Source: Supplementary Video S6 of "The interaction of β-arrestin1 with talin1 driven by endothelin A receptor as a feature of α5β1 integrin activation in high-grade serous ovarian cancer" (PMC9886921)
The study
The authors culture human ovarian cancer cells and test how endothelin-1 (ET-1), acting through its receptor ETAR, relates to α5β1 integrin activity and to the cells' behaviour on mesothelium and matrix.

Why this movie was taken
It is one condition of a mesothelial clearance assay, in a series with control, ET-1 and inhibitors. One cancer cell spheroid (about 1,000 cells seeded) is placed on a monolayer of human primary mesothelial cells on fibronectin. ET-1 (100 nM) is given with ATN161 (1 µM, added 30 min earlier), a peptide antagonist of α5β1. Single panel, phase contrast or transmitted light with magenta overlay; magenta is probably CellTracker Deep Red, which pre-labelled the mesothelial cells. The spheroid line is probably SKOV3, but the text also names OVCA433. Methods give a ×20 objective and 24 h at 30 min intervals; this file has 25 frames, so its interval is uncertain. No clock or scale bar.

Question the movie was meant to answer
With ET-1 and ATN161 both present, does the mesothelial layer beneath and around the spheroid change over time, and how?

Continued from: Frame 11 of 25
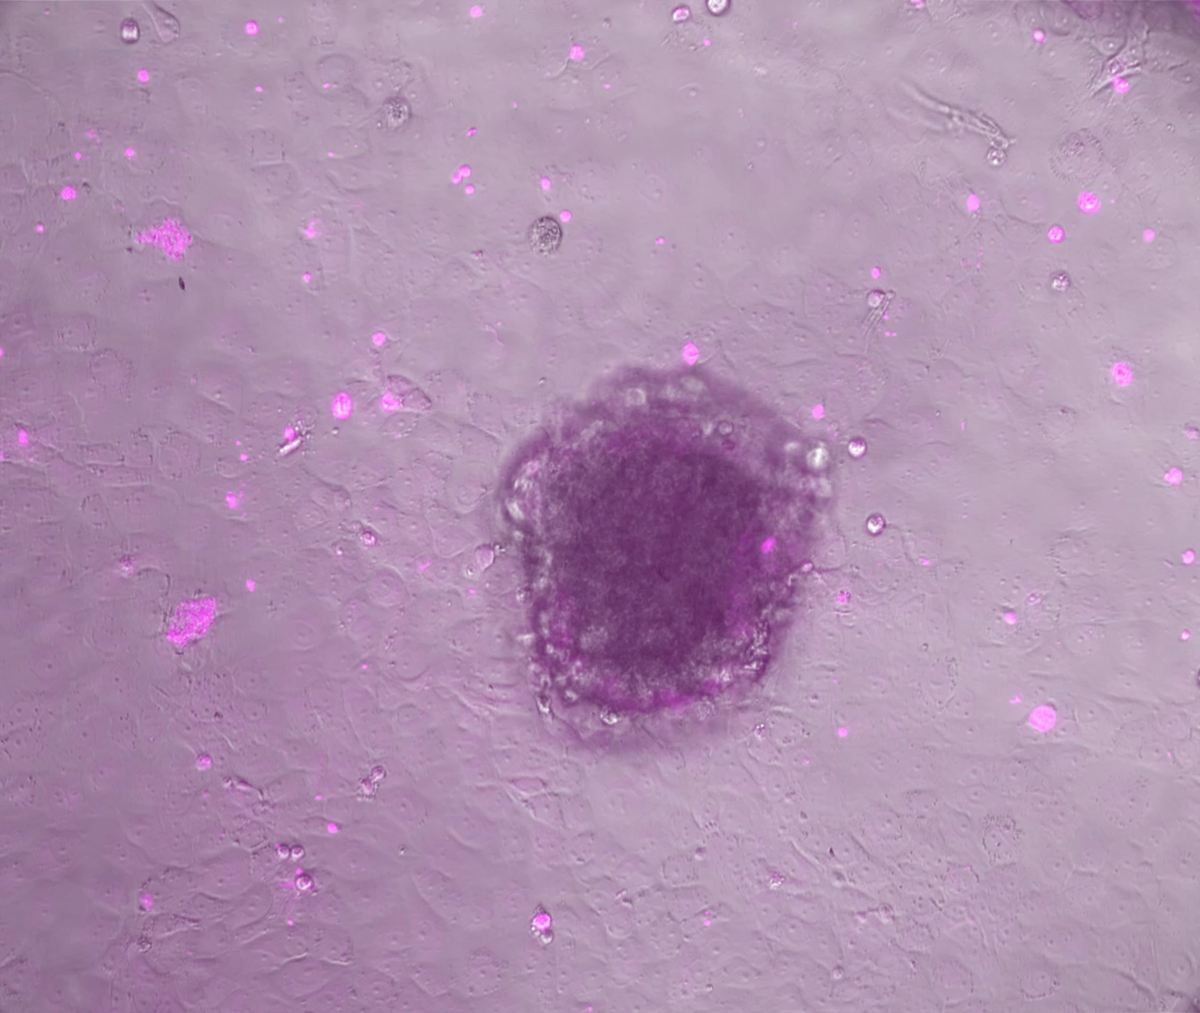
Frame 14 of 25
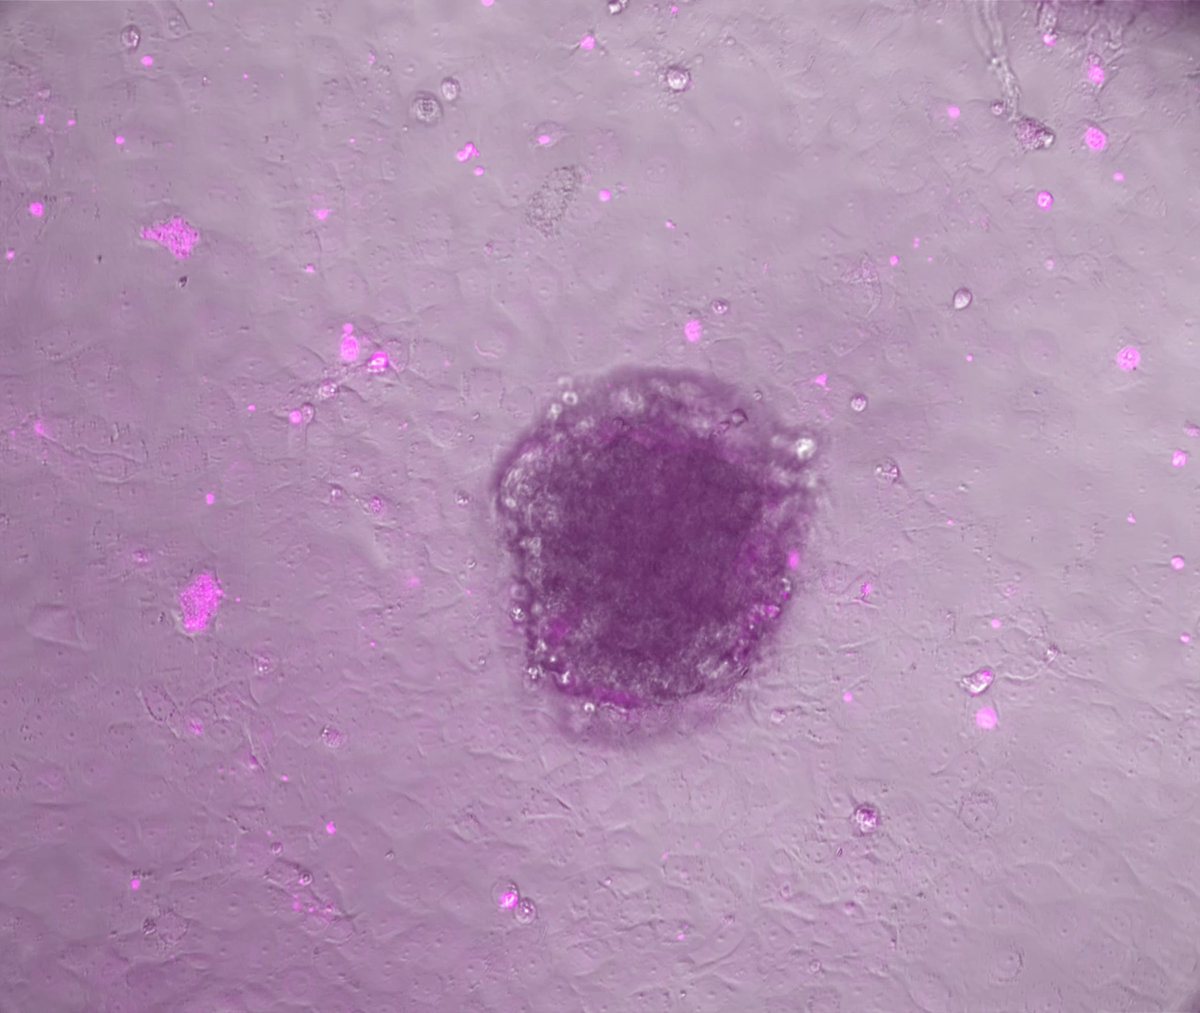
The opening in the mesothelium reaches roughly half of the spheroid's footprint, and a nearly continuous band of bright label now encloses it. Mesothelial cells have probably been crowded into a collar beneath the spheroid's margin. An intensely labelled body moves from inside the right flank's outline to its edge as the neighbouring border of the opening advances; it is probably carried outward with the displaced cells.

The spheroid does not follow with a flat front. Its footprint is almost unchanged, and a few small rounded cells persist on its upper left shoulder, probably loosening or extruded at the surface. Clearing the layer and spreading over the exposed matrix are therefore separable here.

Outside, flat cells still reach the rim. Above the spheroid, a rounded granular cell lost its refractile border and became a flat, granular oval; it was probably spreading onto the layer, though lysis could look similar. To the right, a large labelled body moved toward the spheroid, so the outward displacement does not extend to every body in the surrounding sheet. The outlined flat cell to the left lost its contour while its labelled companion remained, so I am less confident about uptake.

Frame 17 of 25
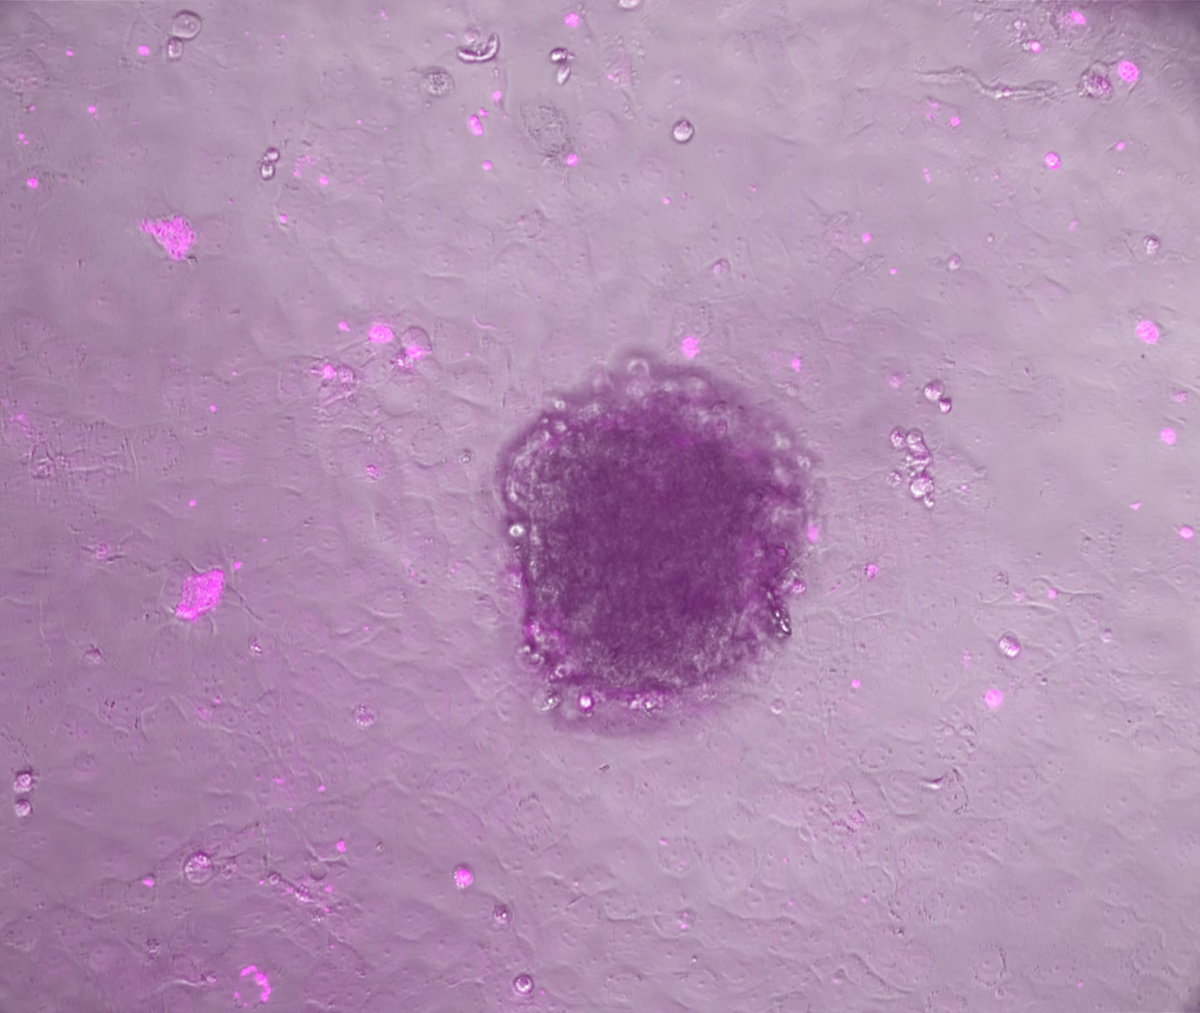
The mesothelial opening has stopped growing quickly. It still covers about half of the spheroid's footprint, but its outline has become rounder as cells that projected inward drew back to the margin. The collar of label persists below and to the sides, so displaced mesothelial cells probably remain packed between the opening and the flat sheet outside, where resistance from crowded neighbours may now balance the force from the cancer cells.

Beyond the rim, the two large, strongly labelled mesothelial cells on the left keep their places, though the lower one tilts and reshapes. The clearance has therefore not visibly displaced the sheet at that distance.

The spheroid's surface is more active than its footprint. Rounded cells emerge at the top and left, and a labelled one settles into view on the lower rim; weak surface cohesion or shedding is likely. A cluster of rounded cells appears well to the right, but its origin is unclear; similar pairs elsewhere could be loose cells aggregating or dividing. The granular oval above moves steadily away as a unit, which favours a living, crawling cell over lysis, although neighbours could be carrying it.

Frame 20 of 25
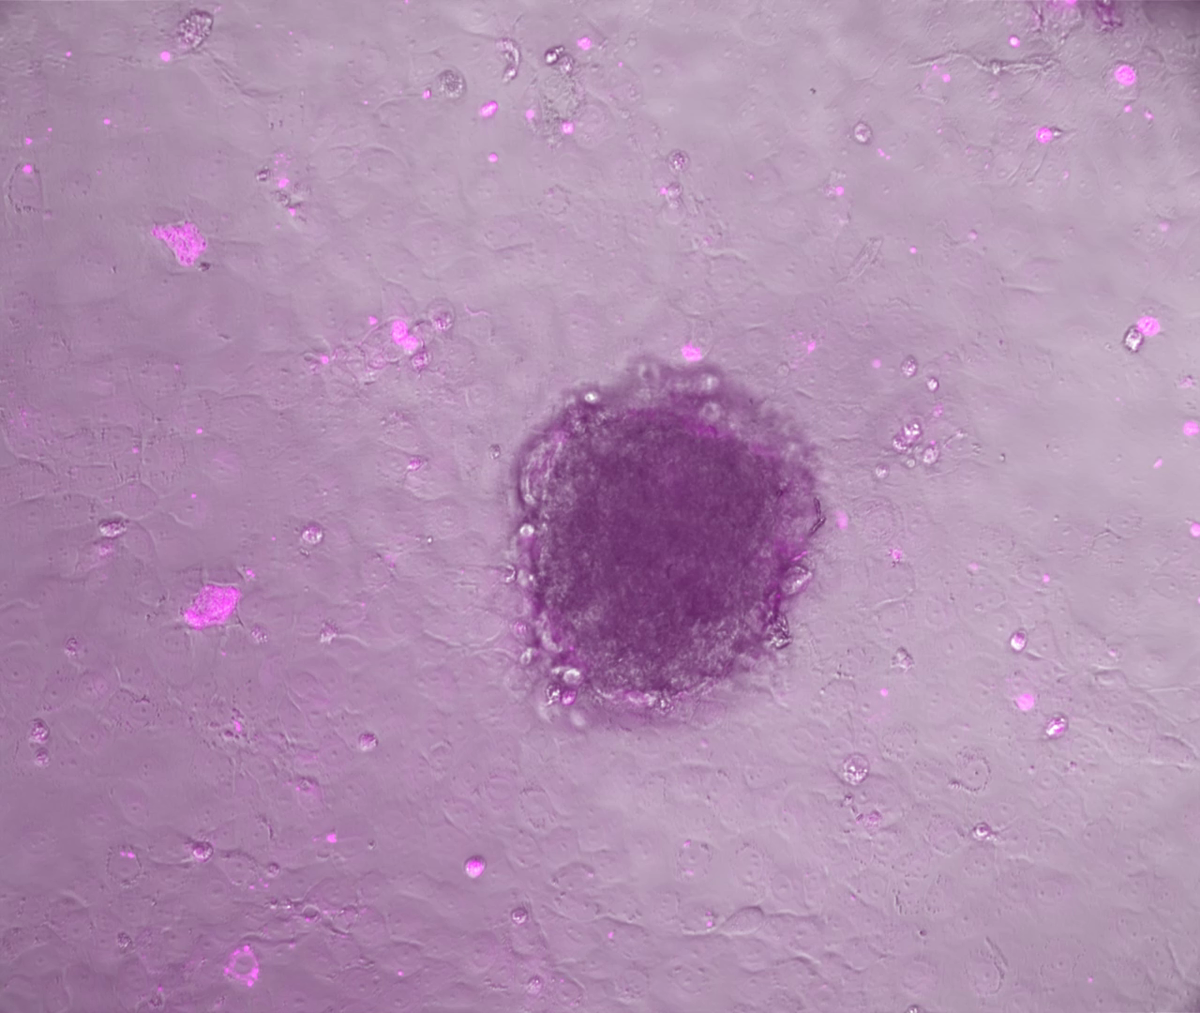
The cleared area beneath the spheroid is maintained but no longer clearly expands, at about half of the footprint. A bright collar of mesothelial label still surrounds it. The small labelled body on the right flank moves just clear of the spheroid; having started inside its outline, it has travelled outward by roughly a fifth of the spheroid's diameter. It probably rode with, or was pushed by, mesothelial cells leaving the space below, though a loose body could have moved alone.

The cancer cells do not spread past the rim. More rounded cells project from the left flank and lower left corner, some just outside the dense rim, and the labelled cell on the lower rim has slid toward that corner. Weak cell-cell cohesion or cell death could produce this. The two strongly labelled mesothelial cells keep their positions once field drift is allowed for, and flat cells still reach the border.

The cluster to the right soon loses its beaded outline and becomes granular and dispersed; its cells may be settling or blebbing and dying. A refractile cell appears between the left flank and the lower labelled cell and persists. The granular oval above keeps moving away.

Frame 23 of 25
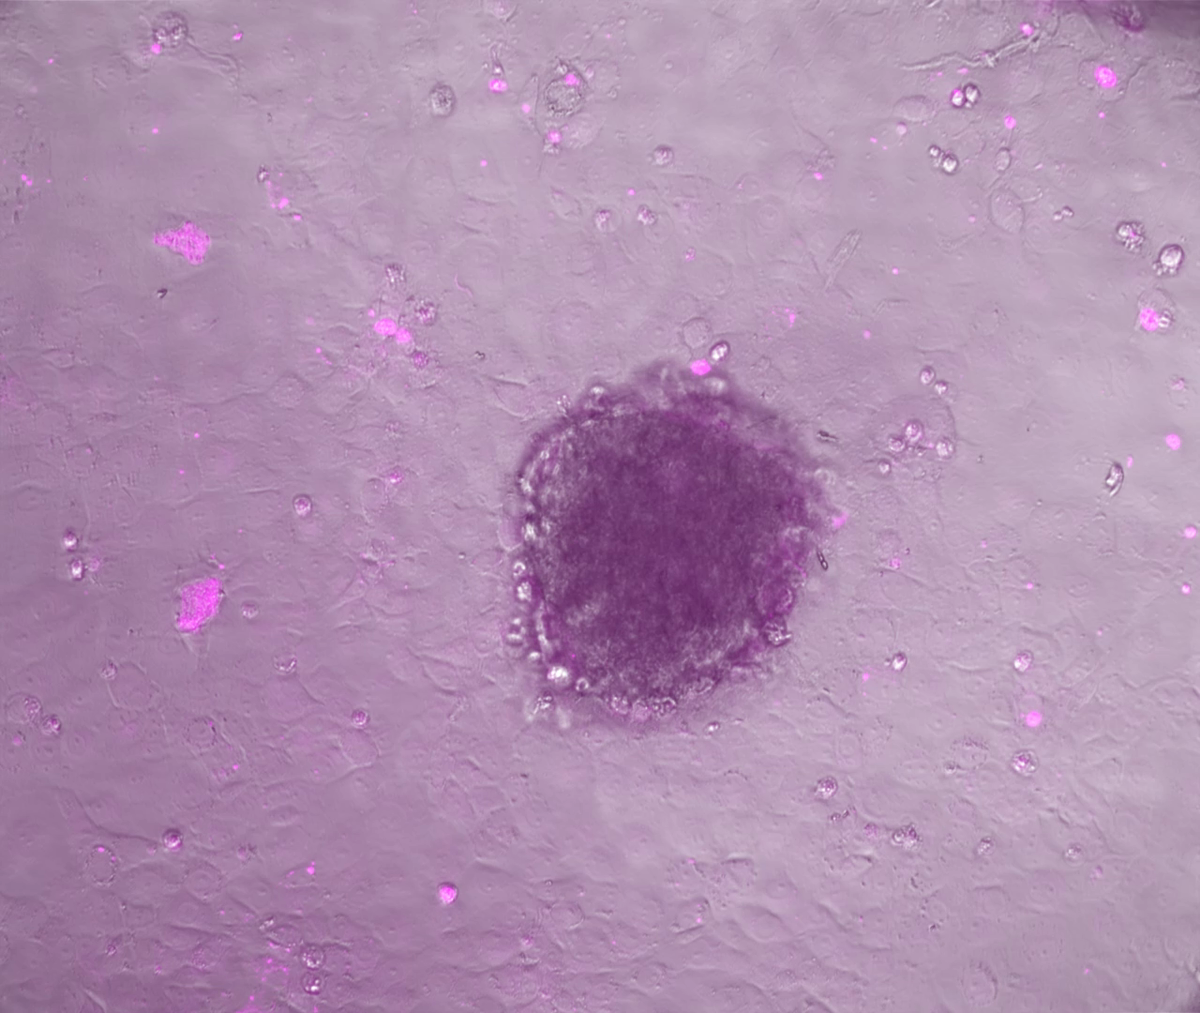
The mesothelial opening holds its size beneath the spheroid, close to half of the footprint, so the layer neither reseals nor retreats past the border. This contrasts with the gaps outside that closed within the first frames: cancer cells probably occupy the cleared area and keep mesothelial cells from re-entering. A faint patch of label remains inside its upper part and could be a leftover cell, debris or dye taken up by the cancer cells.

The left flank now carries a nearly continuous row of rounded, refractile cells, but none flattens or crawls onto the layer. These are probably weakly cohesive, blebbing or dying cancer cells. The right flank bulges slightly, its blurred edge now reaching the labelled body that had moved clear of it; the body itself stays put, so the spheroid has come to it.

Flat mesothelial cells still reach the rim. One beside the left flank briefly became a distinct oval, then blended back without leaving a gap. The lower strongly labelled cell tilts upright in place. Rounded cells, several paired, have appeared far to the upper right; division, death or settling could explain them, and their distance argues against spheroid traction.

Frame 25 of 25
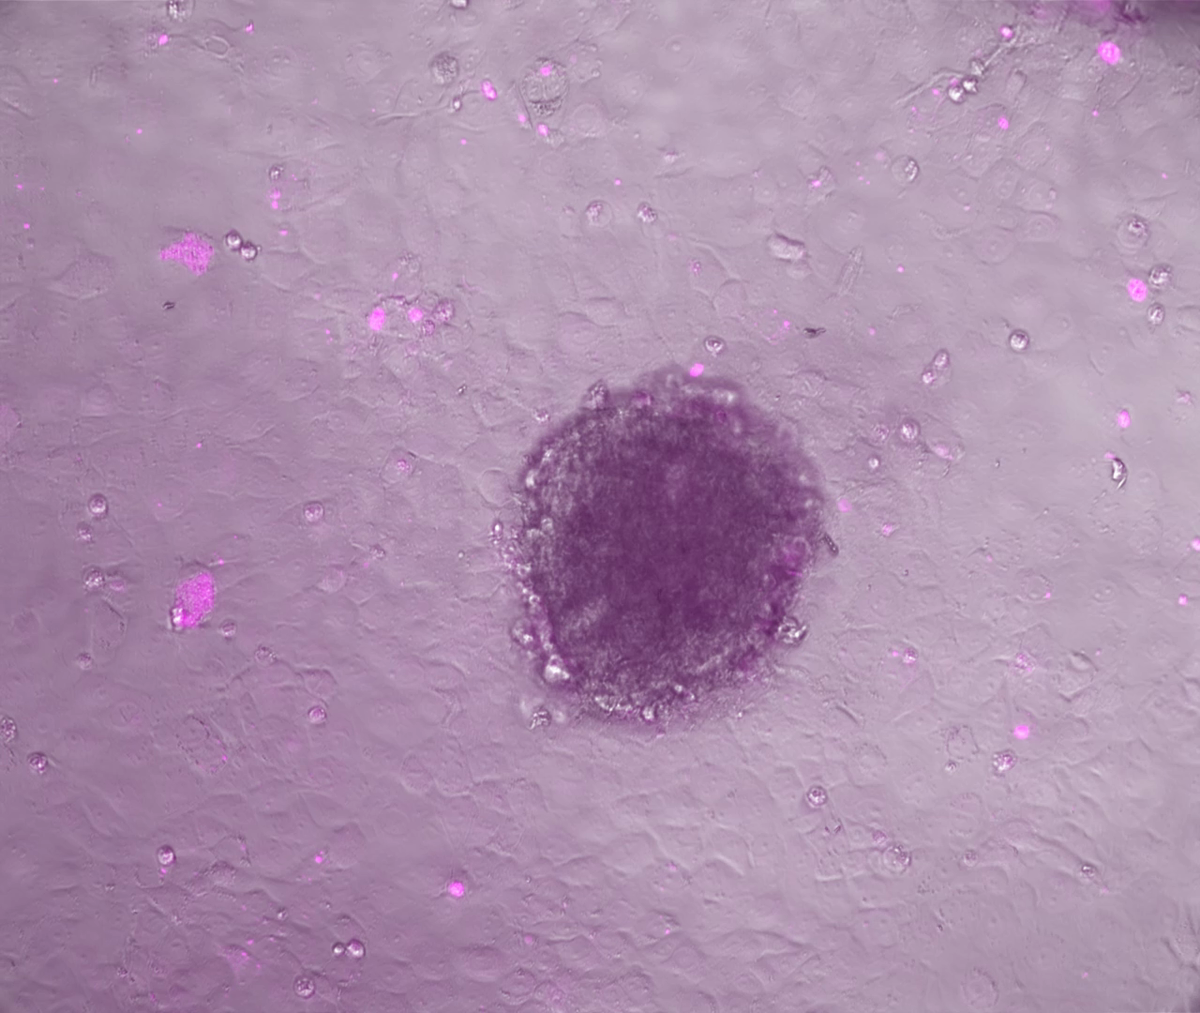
The movie ends with the mesothelium cleared beneath the spheroid but intact around it. The label-free opening covers somewhat more than half of the footprint and is edged by a narrower, dimmer collar of mesothelial cells; its border is harder to place now that the label is weak. Flat cells outside still reach the rim, so the dense mass hides almost all of the cleared area.

The spheroid is still thick and cohesive. Its right flank has filled out into a smoother curve, probably through internal rearrangement, and the blurred fringe along its lower edge is too narrow to call spreading. The refractile row on the left flank is more broken, with small granular bodies outside it, so it was not building steadily, as I implied; surface cells may be turning over through blebbing, death or shedding. In the upper right, one rounded cell has a flatter margin, which suggests respreading.

ET-1 with ATN161 therefore permitted clearance in this spheroid without outward spreading. That fits a compound that weakens α5β1 signalling but leaves adhesion and force, or else other integrins carrying the load; one spheroid cannot separate these.

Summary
A tumour spheroid clears mesothelium through integrin contact with matrix and actomyosin force (PMC8337086). Here ET-1 should stimulate ETAR while ATN161 antagonises α5β1. I use frame numbers because the interval is uncertain: 25 frames span 24 h only if spaced hourly.

In frame 1 labelled mesothelial cells form an almost unbroken layer under the spheroid, with label-free gaps beside and below it. Those gaps fill with labelled cells by frame 3, while a new opening appears beneath the spheroid in frame 2. It grows to about a quarter of the footprint by frame 5, under half by frame 11 and roughly half by frame 14, then changes little. Bright label gathers around it, as if displaced cells were crowded into a collar. Above, the spheroid slid slightly over the layer in frames 1–6, became smoother, shed or exposed rounded surface cells, and never sent out a flat front.

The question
The mesothelial layer beneath the spheroid was cleared; the layer around it was not. The opening ends at about half of the footprint, while flat cells outside still reach the rim. The mesothelial label in frames 1, 2, 5, 8, 14 and 25 shows this best; transmitted light alone hides it. A labelled body moving from inside the right flank to just outside it in frames 11–20 supports outward displacement.

Single spheroids in the companion movies give context. With ET-1 alone the opening ends near the whole footprint and a spiky fringe of cells spreads outward; in the control it reaches about a third, and with ATN161 alone about a tenth. This movie therefore shows less clearance than ET-1 alone and no fringe, but not a block. The spheroids differ in size and starting gaps, so replicates must decide how much ATN161 reduces clearance.

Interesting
First, opening the layer and spreading onto matrix may be separable. ATN161 is reported to inhibit integrin signalling without blocking adhesion (PMC2361324), so cancer cells might still hold and pull yet fail to spread. Confidence is high in the opening, low in this cause. Traction maps and active-α5β1 staining under the spheroid, with ATN161 or an adhesion-blocking α5 antibody, would test it.

Second, the same mesothelium closes bare gaps within one or two frames yet leaves the opening under the spheroid unsealed. Cancer cells probably occupy it. Confidence in both observations is fairly high. Removing the spheroid after frame 14 and watching whether the layer reseals would test the idea.

Third, intensely labelled bodies fall to less than half of their starting number, while refractile bodies become commoner. Dye loss, debris uptake, death, division or settling could contribute. Confidence in the trend is moderate, in any cause low. Caspase and phospho-histone H3 reporters, with separately labelled cancer cells, would separate these.

